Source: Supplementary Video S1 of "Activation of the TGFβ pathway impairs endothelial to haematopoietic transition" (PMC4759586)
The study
The authors differentiate mouse embryonic stem cells in vitro to model how blood progenitors arise from endothelial cells, and test what activating or inhibiting the TGFβ pathway does to this process.

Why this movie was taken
It is the untreated control (haemogenic endothelium medium, nothing added) for companion movies with DMSO, a TGFβ receptor inhibitor or TGFβ2. The cells were sorted as VE-Cadherin+ CD41+ ("Pre-HPC", carrying an endothelial and a blood marker) and replated on gelatin; the parent line is probably Runx1+/hCD4, but this is not stated for the movie. Single-panel phase contrast in an incubator microscope, with no fluorescent marker. Cell shape and the number of round cells were the read-outs. One image every 15 min; the legend says 64 h, but 241 frames would span 60 h, so the exact start and end are unsure. No clock is printed. Scale bar 200 µm.

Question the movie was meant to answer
How do the shape, attachment and number of these cells change over about two and a half days in normal medium?

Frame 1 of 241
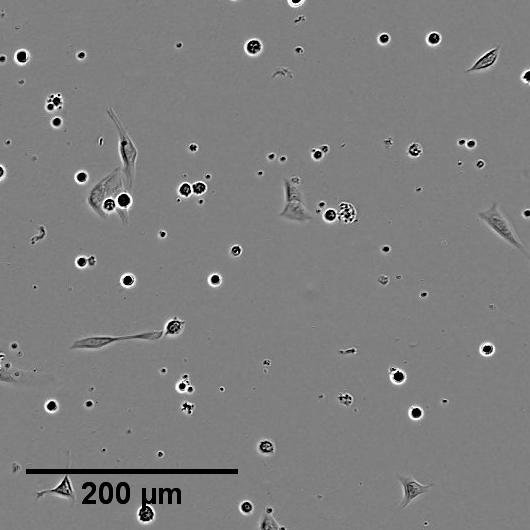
These cells are caught between two identities: they carry VE-Cadherin, the adhesion protein of endothelial junctions, together with CD41, an early blood marker. In the embryo, haemogenic endothelial cells make this transition as Runx1, with partners such as Gfi1, shuts down the endothelial programme. The cells loosen their junctions and matrix contacts, round up and are released as blood progenitors. TGFβ signalling can favour endothelial or mesenchymal traits, so the companion movies push it up or down; this untreated culture shows what the cells do under the medium's own signals.

At the start the population is sparse and mixed. About ten cells have gripped the gelatin and spread as spindles or small polygons, one stretching roughly 85 µm, and most lack neighbours with which to build an endothelial sheet. Many others are compact, refractile spheres around 10 µm across, a few resting on or beside spread cells. Shape alone cannot separate blood-like cells from sorted cells that have not yet attached, or from dying ones. Clustered blebs and particles of a few micrometres suggest that some cells died, probably from the stress of sorting and replating. Roundness now is therefore not evidence of completed transition; later attachment, movement and division must decide.

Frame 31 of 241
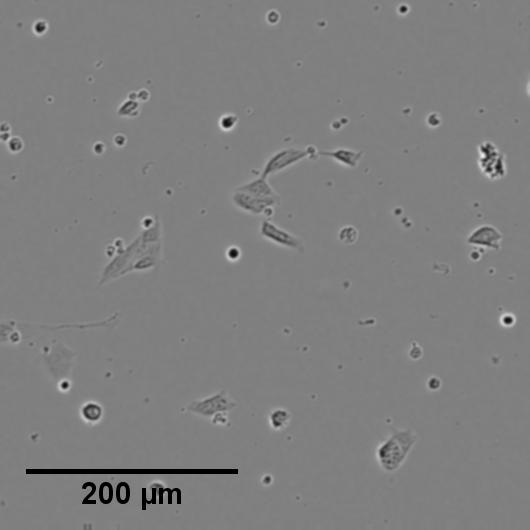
Over these roughly seven hours the attached cells are motile and still strongly adhesive, with no clear net release of round cells. They extend and retract processes, turn from spindles into polygons and move across the gelatin. Several now touch in a loose central chain, two of them broadly apposed. VE-Cadherin could support such contacts, but they shift from hour to hour and no stable sheet forms.

Rounding can be reversible here. The cells on the left, spread earlier, contracted into a lobed cluster and then flattened again at the same place. A spindle near the centre was also probably replaced by a rounded cell, with more spread cells nearby later. Division would explain both, but no cleavage was caught, so temporary retraction remains possible.

Fewer bright spheres remain, through attachment, drifting away or death, though softer focus exaggerates the loss. One sphere below the chain hardly moved relative to nearby debris, suggesting an inactive or dying cell, and a clump of blebs probably marks further death.

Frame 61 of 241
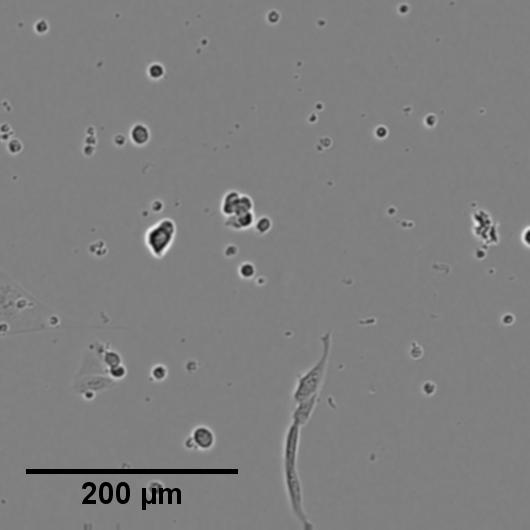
The population is now shifting from spreading towards rounding, as more cells lose adhesion than gain it. The central chain breaks up within the first two hours or so. Cells remaining there stay spread for hours, then give way late to a tight cluster of spheres. The left group is less steady. About three hours in, its two cells draw up side by side as rounded lobes, and within an hour they have spread again. They later fold together into one refractile body that stays compact for the last two hours, so it is probably a contracted, still adhering pair. Other spread cells round up singly.

Weaker matrix contacts and higher cortical tension could produce this, as in endothelial-to-haematopoietic transition, but so could mitosis or early apoptosis. The lobed cluster is the most ambiguous case, and the left pair's re-spreading warns against calling any of this final.

One cell near the lower edge rounded, re-spread and was followed by two long spindles joined end to end. A small round neighbour touched it and disappeared against it about an hour before two cells could be told apart, so joining is at least as likely as division. The immobile sphere below the former chain shrank and faded, supporting death.

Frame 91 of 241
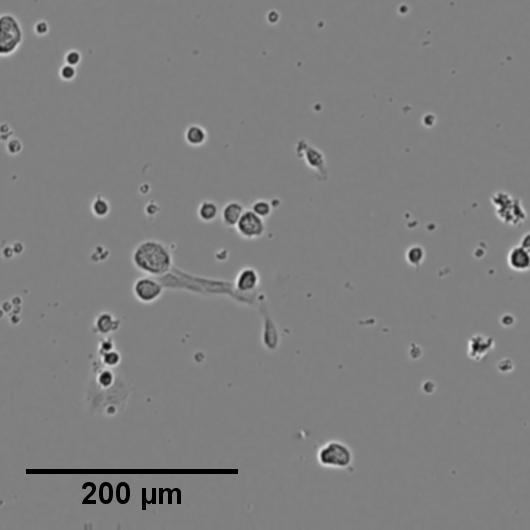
The population keeps cycling between rounded and spread, while compact, blood-like cells become somewhat more numerous. Within about an hour thin, spread cells reappear around the lobed central cluster, so it was not simply dying; after hours of shifting shape, a row of four separate round cells lies there. The compact body beside it stays refractile for roughly five hours, at times showing two lobes, then loosens into two broad, apposed cells with smaller ones alongside. That fits a contracted pair better than one cell in mitosis. A long cell and a teardrop-shaped one later extend from this area, probably rebuilding matrix contacts.

Near the lower edge, one of the joined spindles rounds first. The other rounds, spreads and, just under four hours in, becomes an isolated sphere about 18 µm across. Fifteen minutes later two cells lie pressed together in its place, soon settling at about 14 µm each, which together match its volume, with no neighbour close enough to have joined. This is almost certainly a division. The daughters stay together, spread as a linked pair about an hour later, then pack into one compact body, so one round outline can hide two cells.

Small round cells shift while nearby debris stays fixed, consistent with weak attachment and either crawling or drift. A second blebbed clump enters from the field's edge and probably marks further death.

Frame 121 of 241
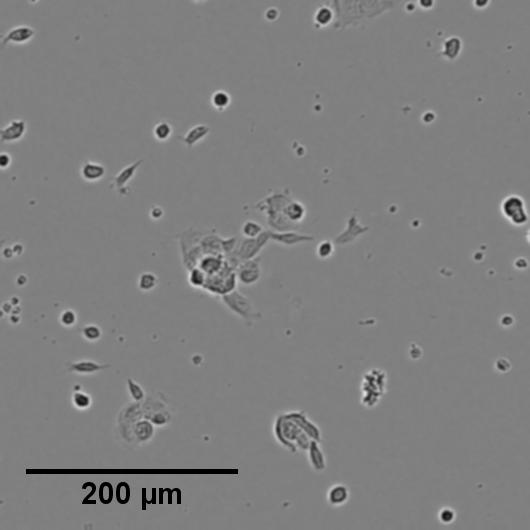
The swing towards compact cells partly reverses: cells rebuild matrix contacts and gather into an island, which then begins to contract. Within about an hour, spindles and polygons form a mobile chain. The large round cell, roughly 35 µm across, stays compact for over two hours, then flattens into a thin, granular sheet, so its rounding was not terminal. Small cells collect beside it, giving a patch of a dozen or more. Recruitment clearly contributes; division probably does too, though no cleavage is seen here. VE-Cadherin could support these contacts, but they keep rearranging.

In the last hour or so, central cells pile into a refractile, lobed heap while others stretch outward. This could be the start of blood-like cluster formation, or only another contraction. Several outlying cells are now short, polarised spindles, so small cells can also adhere.

Both blebbed clumps on the right travel past fixed debris, one by about 200 µm and the other by about 175 µm before it leaves the field. For hours at a time each keeps the same outline and coarse texture while it turns, so they behave as rigid bodies. That favours loose, dead aggregates nudged by fluid or passing cells over crawling cells.

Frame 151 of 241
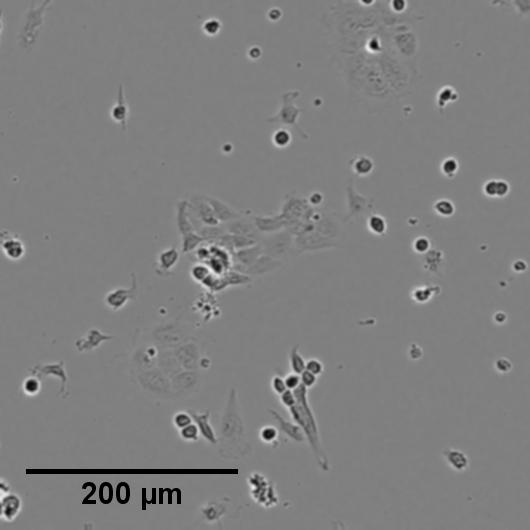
The population is now separating into two behaviours: some cells flatten into cohesive, endothelial-like islands, while others stay small and compact. The central island first contracts, then from about four hours onward its cells spread into a thin sheet beside the heap. That heap stays refractile throughout, too long for one mitosis, so a lasting loss of adhesion or an overlying cluster is likelier, with some death possible. Two other patches, toward the lower left and at the upper edge, also persist and become broad multicellular sheets, as VE-Cadherin junctions and stronger matrix contacts would allow.

Below, a compact body gains small round cells until it resembles a bunch of grapes; by the end, about six lie along elongated cells. This is the best blood-like cluster yet, but recruitment, division and budding cannot be distinguished. Equal-sized round doublets suggest proliferation.

The remaining blebbed clump shifts another 140 µm or so past fixed debris. It holds its size and never spreads or extends a process, turning with little change of texture for long stretches, so a dead aggregate carried along still fits best. Fragmented bodies elsewhere suggest continuing death.

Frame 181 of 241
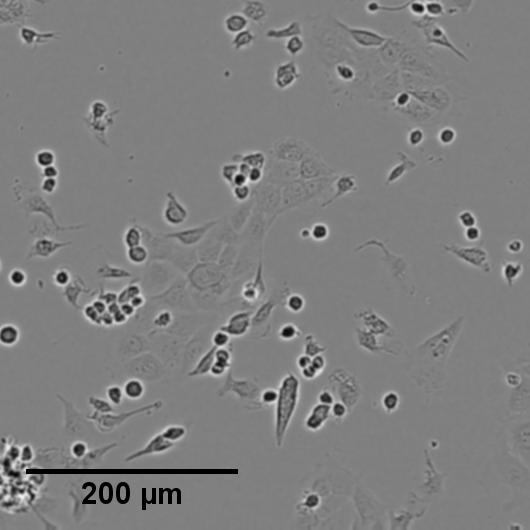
The culture is expanding in both forms at once: adherent cells join into a larger endothelial-like sheet, while loose, compact cells multiply around it. Over about five hours the central and lower-left islands extend toward each other and fuse, giving one thin sheet of polygonal cells roughly 240 µm long. Its flat cells stay closely apposed, as VE-Cadherin junctions and firm matrix contacts would allow, although smooth-muscle-like or mesenchymal cells could look similar.

The refractile heap tightens into a ball, shifts across the lower-left island, then loosens at the sheet's edge into about a dozen separate round cells. This favours an overlying, weakly attached cluster over my earlier suggestion of partial death. The lower grape-like cluster instead breaks into small groups, with spindles nearby.

Repeated pairs and foursomes of similar-sized round cells suggest proliferation, though immigration also contributes and no budding from the sheet is resolved. Death also occurs: away from the sheet, a round cell is replaced within 15 minutes by a few small beads, as in apoptosis. A thin, ruffled cell then meets the beads, becomes lobed and refractile, and spreads again within about an hour. This looks like engulfment, perhaps by a macrophage-like cell, though nothing tests it. The persistent granular clump in the lower-left corner probably contains dying cells.

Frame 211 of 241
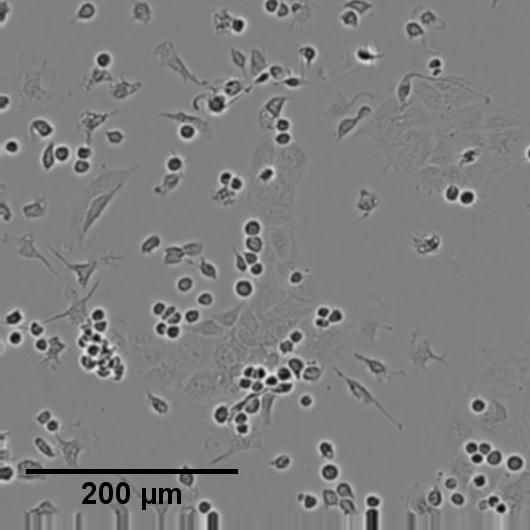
The loose, compact cells now outpace the adherent ones: over about seven hours round or short-bodied cells rise about 1.6-fold, while the flat endothelial-like sheets persist. The rise is slow for the first five hours and mostly comes in the last two or so, which is too abrupt for division alone, and it is somewhat steeper near the field's margins. Entry from outside, or cells settling into view, must therefore contribute strongly. The central sheet becomes thinner and the upper-right one broader, so wholesale rounding of sheet cells cannot be the main source. Repeated pairs and foursomes of similar cells still favour proliferation within a weakly attached, probably blood-like pool. Some release from the sheets remains possible, but no cell is seen leaving one.

The cluster below the central sheet grows from a few cells to about nine, loosens, then regroups as roughly fifteen along the sheet's edge. Nearby, a large folded body flattens into elongated cells that join it, so loose and adherent forms still mix. The refractile cluster on the left persists but now includes smaller, irregular bodies, suggesting some death. The corner clump is no longer in view, through detachment or field drift. Spindles remain, so commitment is far from uniform.

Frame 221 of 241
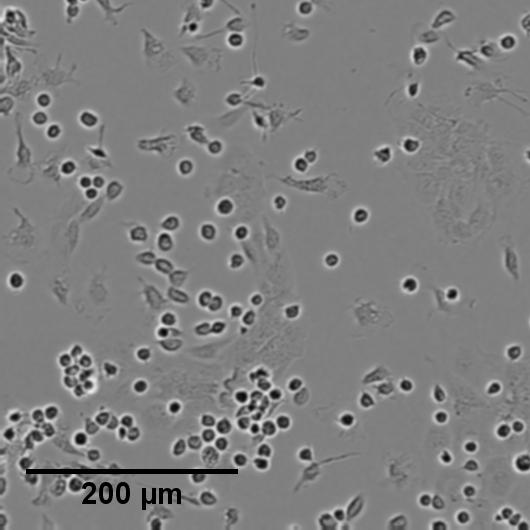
The loose, blood-like cells now mostly rearrange and gather, with a modest further rise in number over two and a half hours. The cluster along the lower edge of the central sheet first draws out into a row beside elongated cells, then broadens into two adjoining groups totalling some 25 compact cells. Another collection of more than a dozen forms to its left within about an hour. Even fast-cycling progenitors could not multiply that quickly, so crawling, drift and entry from outside the field must contribute, with division adding some pairs.

Above the sheet, round cells repeatedly line up along a flat spindle and scatter into doublets, suggesting brief, weak contacts rather than durable junctions. The refractile cluster on the left opens into about ten to twelve smooth, similar-sized cells; its irregular bodies, which I read as partial death, were probably mostly crowded live cells.

The central sheet stays flat beneath this traffic. The upper-right sheet looks narrower and more granular, perhaps from retraction, but does not round up, and no cell is seen leaving either sheet.

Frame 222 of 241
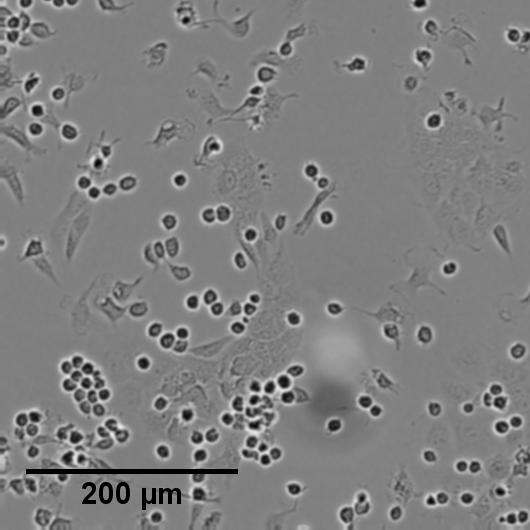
The loose, blood-like cells are reshuffling their weak contacts, with no clear rise in total number. The cluster on the central sheet's edge persists, but the group adjoining it breaks up, leaving scattered cells and pairs, with about six compact cells just below the main cluster. The left-hand cluster settles into a neat raft of about 14 smooth, similar-sized cells, again supporting crowded live cells rather than widespread death.

The attached cells change too. The spindle above the sheet turns steeply and keeps round neighbours, while others shift around 20 µm in different directions, which field drift or fluid flow alone cannot explain. That is fast for endothelial cells in 15 minutes, but it is no faster than the steps just before it, in which round cells typically moved at least 11 µm or so. These are therefore probably highly motile cells, perhaps haematopoietic.

Both sheets remain flat, and no release from them is seen. The blurred patch beside the central sheet is out-of-focus shading, not a cell.

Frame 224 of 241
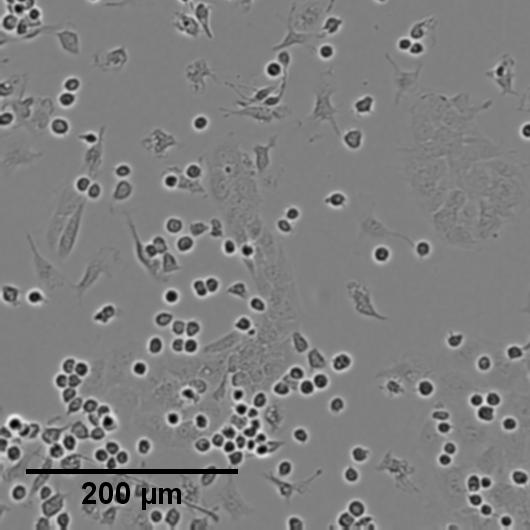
The loose, blood-like cells are crawling and regrouping while their adherent neighbours hold position, with no clear rise in number. The left raft opens from a compact patch into a bent chain that runs into the group below it. The heap on the central sheet's edge first stretches along that edge, then spreads into some 15 separate compact cells, with about six more gathered to its upper right. Such quick exchange of partners suggests weak, short-lived adhesion. A row above the sheet folds into a neat foursome, so these patterns can arise by rearrangement as well as by division.

The thick spindle above the sheet is gone within the first step, leaving small cells, one with a thin tail; it may have contracted or migrated. The paired spindles on the left barely move, which argues against field drift, so the movement of the loose cells is their own. Both sheets stay flat, and no cell is seen leaving them.

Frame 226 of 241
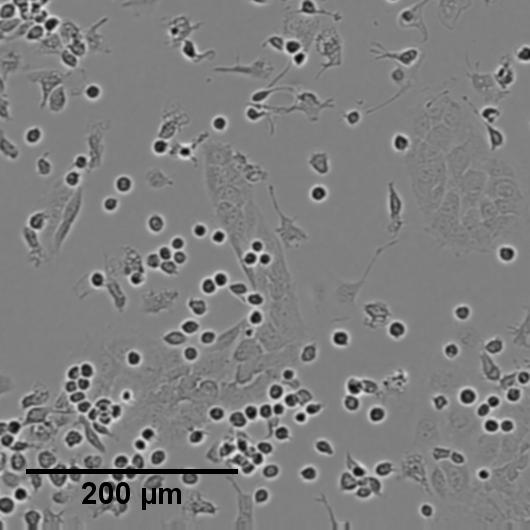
The blood-like cells keep trading partners within minutes, with no clear gain in number, and some briefly grip the gelatin. The loose heap on the central sheet's edge first strings out into a beaded row along that border, then divides into a line of about six cells and a tight, refractile knot below. The foursome above the sheet does not last: two of its neighbours ruffle and a compact trio forms beside them, then the group scatters into separate cells, some lemon-shaped, as if starting to polarise.

The left chain is steadier. Its upper cells stay put while its lower end curls into a rosette, so contact lifetimes differ between groups. Several thin, granular cells change outline at every step, and one near the upper-right sheet seems to advance with a long tail trailing behind. Such ruffling might mean macrophage-like cells, but no marker tests this.

A speck beside the central sheet stays fixed, as do the paired spindles, so this is not field drift. Both sheets remain flat, their borders crisper perhaps through focus, and no release is seen.

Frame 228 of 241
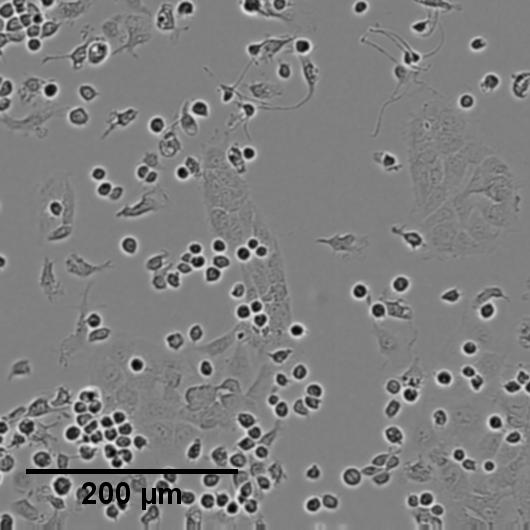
The blood-like cells keep exchanging neighbours with no clear rise in total number, but their clusters are not equally fleeting. The left chain and rosette condense into a raft that then grows to about 20 compact cells as the small group just below merges with it. Recruitment explains this, since division could not add so many in half an hour. Meanwhile the knot and beaded row along the central sheet's edge string out diagonally, then scatter into small groups. At the field's corner, away from both sheets, a dozen or so cells now lie packed edge to edge, up from about six some 90 minutes ago, so that raft holds its members far longer.

To the right of the beaded row, cells press into two large, split bodies and then appear as four lens-shaped cells. This resembles division, but about as many cells were there beforehand, so temporary pairing fits equally well.

Near the upper-right sheet, small-bodied cells extend thin, curved processes up to roughly 80 µm long. Some are probably still-anchored tails drawn out as the bodies move, but several cells hold processes on opposite sides, which a simple trailing tail does not explain. The central sheet's cells shift and ruffle their borders, suggesting junction remodelling within a stable sheet; none rounds up or leaves.

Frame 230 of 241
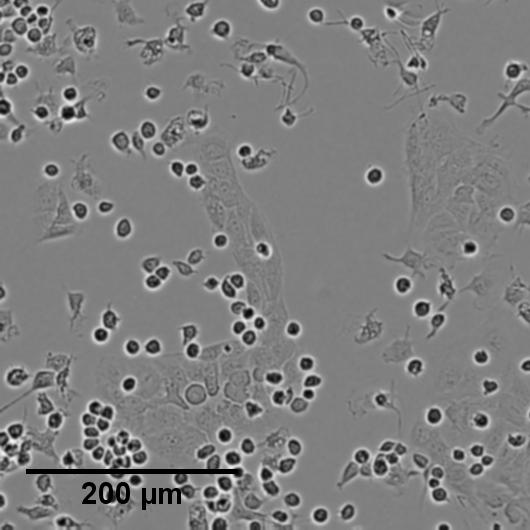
The blood-like cells keep splitting and re-forming their groups, with no clear rise in number. The left raft stays compact for the first 15 minutes, then opens into a double file of about eight cells and a tight rosette below. Its neighbours beside the central sheet break into trios and a loose string, so even the steadier raft is held by weak contacts.

Near the upper-right sheet, the small cells keep thin, forked processes of about 55 to 60 µm through the first step; by the second the longest are nearer 35 to 40 µm while the bodies stay grouped. That fits slow retraction of still-anchored processes, though dendritic or macrophage-like cells could make such arms too.

The central sheet stays attached, but low-contrast outlines inside it change at each step, ending as a ring about 20 µm across beside a finger-shaped outline. These could be cells crawling beneath the sheet, as blood progenitors do under stromal layers in other cultures [PMC6209430], or gaps opening as junctions remodel. They do not show release. The dark cell lying over the left paired spindles is no longer there, so their changed shape last time was probably partly overlap.

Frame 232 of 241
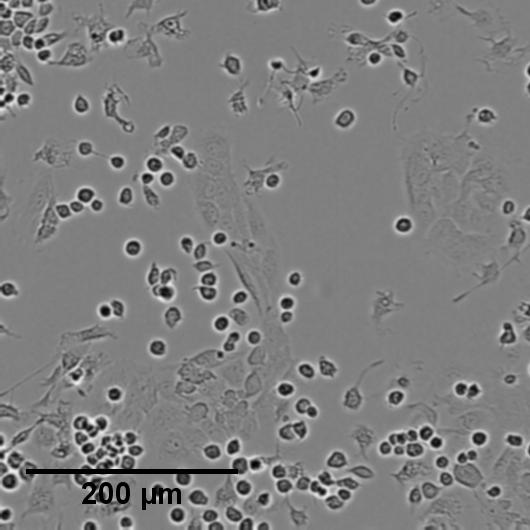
Some compact cells are probably burrowing beneath the central sheet as the rest keep reshuffling above and beside it. The ring and finger-shaped outlines first give way to a connected, lobed outline. That then resolves into several separate rounded or teardrop-shaped bodies about 15 µm across, plus a scalloped patch. Discrete, cell-sized forms that move and lack bright halos favour flattened cells crawling under the sheet over the junctional gaps I also considered, though focus through the layers was not tested. Blood progenitors do this under stromal cells in other cultures, so the sheet may be serving as a support layer.

Contact lifetimes still differ: the left raft holds its place for half an hour, while a group below the upper-right sheet packs into a clump, then lines up as a double row. One stationary round cell on the sheet's neck shrinks, then only specks remain there, suggesting apoptosis. A nearby thin spindle lengthens to about 65 µm. Total number shows no clear rise, and no release is seen.

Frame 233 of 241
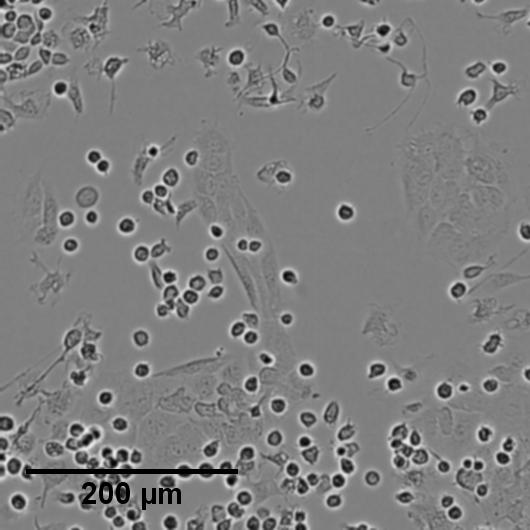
The cells beneath the central sheet are probably still crawling, and some may be moving in and out of that layer. The teardrop and rounded bodies give way to an angular patch, a box-like outline and several lobed ones, all without halos, as if squeezed cells were changing shape. At the outlines' edge, a small dark, angular cell with a thin tail could be wedging under or out. A haloed round cell now sits where one teardrop lay, so emergence is possible, but another cell could have crawled on top.

Above, two small groups beside the sheet combine into about ten cells, the left raft breaks into smaller groups, and the double row at lower right folds into a rosette. Total number shows no clear rise.

Two small round cells now occupy the site of the specks, so my apoptosis reading is less secure; they may have arrived over debris. Both sheets stay flat.

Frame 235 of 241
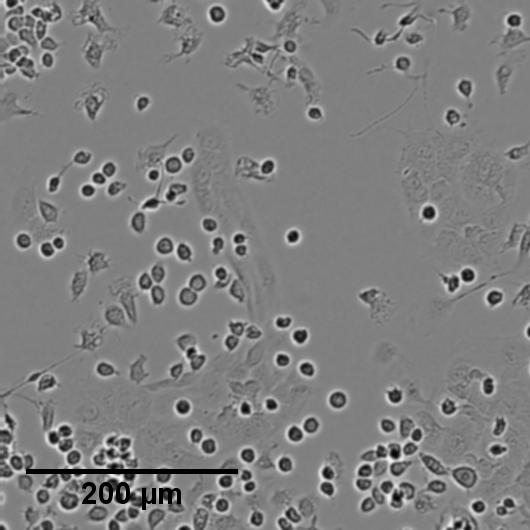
The cells beneath the central sheet are probably dispersing or changing layer, since their halo-free outlines thin out while the sheet stays flat. The angular and lobed shapes first become three or four smooth, rounded ones, one partly overlapped by a haloed cell. Only a double-lobed outline and a ragged remnant then stay prominent, with a pale teardrop nearer the sheet's neck. Two compact cells now sit beside the remnant, so emergence is possible, but neither can be traced from below. Similar rounded outlines appear at the lower border of the upper-right sheet, so both sheets may support such crawling.

Loose cells keep regrouping: the left raft packs together, then splits into smaller groups, while the lower-right rosette becomes a loose cluster of about 20. Growth that fast must be mainly recruitment.

The two small cells on the sheet's neck stay paired and rotate about 90 degrees, which favours an intact, adhering pair and further weakens my apoptosis reading there. Total number shows no clear rise.

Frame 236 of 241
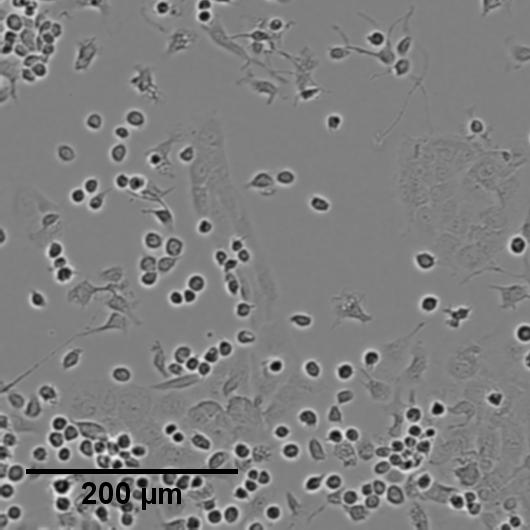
Cells beneath the central sheet are probably still active, so my reading that they were dispersing now looks premature. The double-lobed outline and ragged remnant give way to two broad, arched outlines roughly 30 µm across. Their smooth, halo-free fronts resemble spread lamellipodia, as if cells were flattening under the sheet, although folds or remodelling borders within it remain possible. The two compact cells beside the remnant are no longer there, but whether they went under or crawled away cannot be traced.

At the left, a ruffled cell at the end of a long spindle is replaced by a triangular body farther along the same line, with a tail reaching back over 100 µm. This probably shows a cell advancing faster than its rear adhesions release.

The loose cells keep regrouping without a clear rise in number: the left heap opens into separate cells, while the lower-right cluster divides into a tight knot and a looser group. The pair on the sheet's neck now lies in a string of about six cells.

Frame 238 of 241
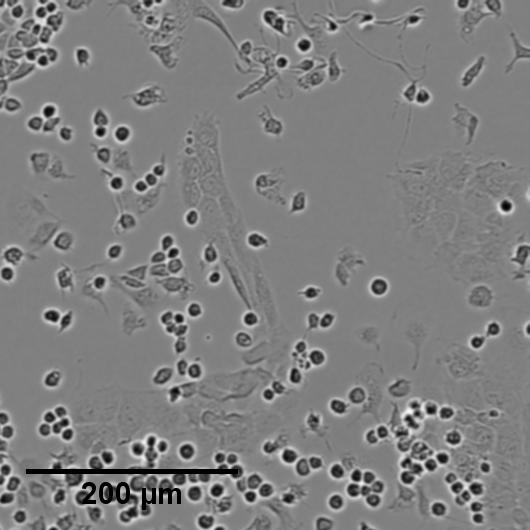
Cells associated with the central sheet keep changing shape, and one may be partly beneath it. The two broad arches first break into smaller outlines beside an oval body. They then become an elongated, halo-free form along the sheet's upper border, with a folded outline below. A dark, haloed cell abuts a flat body at that border, as if half wedged under, though two touching cells would look the same.

The cell with the 100 µm tail is no longer visible after 15 minutes. A short spindle lies nearby, consistent with its rear adhesions letting go, but identity is uncertain. Flat, angular cells then gather above that site, so some small cells still grip the gelatin.

The left heap condenses into a raft of about seven, while the lower-right knot loosens and another group lines up beside it. Three spheres of about 5 µm on the sheet's neck, and fragments among round cells nearby, suggest some apoptosis. Total number shows no clear rise, and no release is traced.

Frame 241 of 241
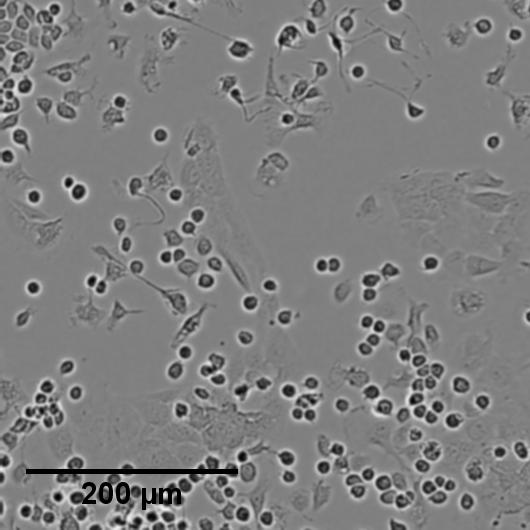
The culture ends as two coexisting populations: flat, endothelial-like sheets, and a far larger pool of loose, motile, probably blood-like cells whose number does not clearly rise in these last steps. In the central sheet, the elongated form and fold break into streaks, then a broad granular area about 65 µm across appears, with a ruffled upper border. That is large for one burrowing compact cell, so remodelling of the sheet's own cells now competes more strongly with my under-sheet crawling reading.

The raft at the field's corner is the most lasting compact group: about six cells nearly five hours ago, about 20 now, pressed into small polygons. Some compact cells can therefore keep close contacts while most exchange partners within minutes.

On the neck, the three spheres give way to two dense bodies inside a thin outline, possibly debris engulfed by a phagocyte, although nothing tests this. To the left, a cell still drags a tail about 90 µm long. The upper-right sheet shows more separate, elongated cells, perhaps loosening contacts without rounding up.

Across the movie, attachment, regrouping, one clear division and probable wider proliferation are supported, but release from endothelium was never traced, and shape alone cannot prove blood identity.

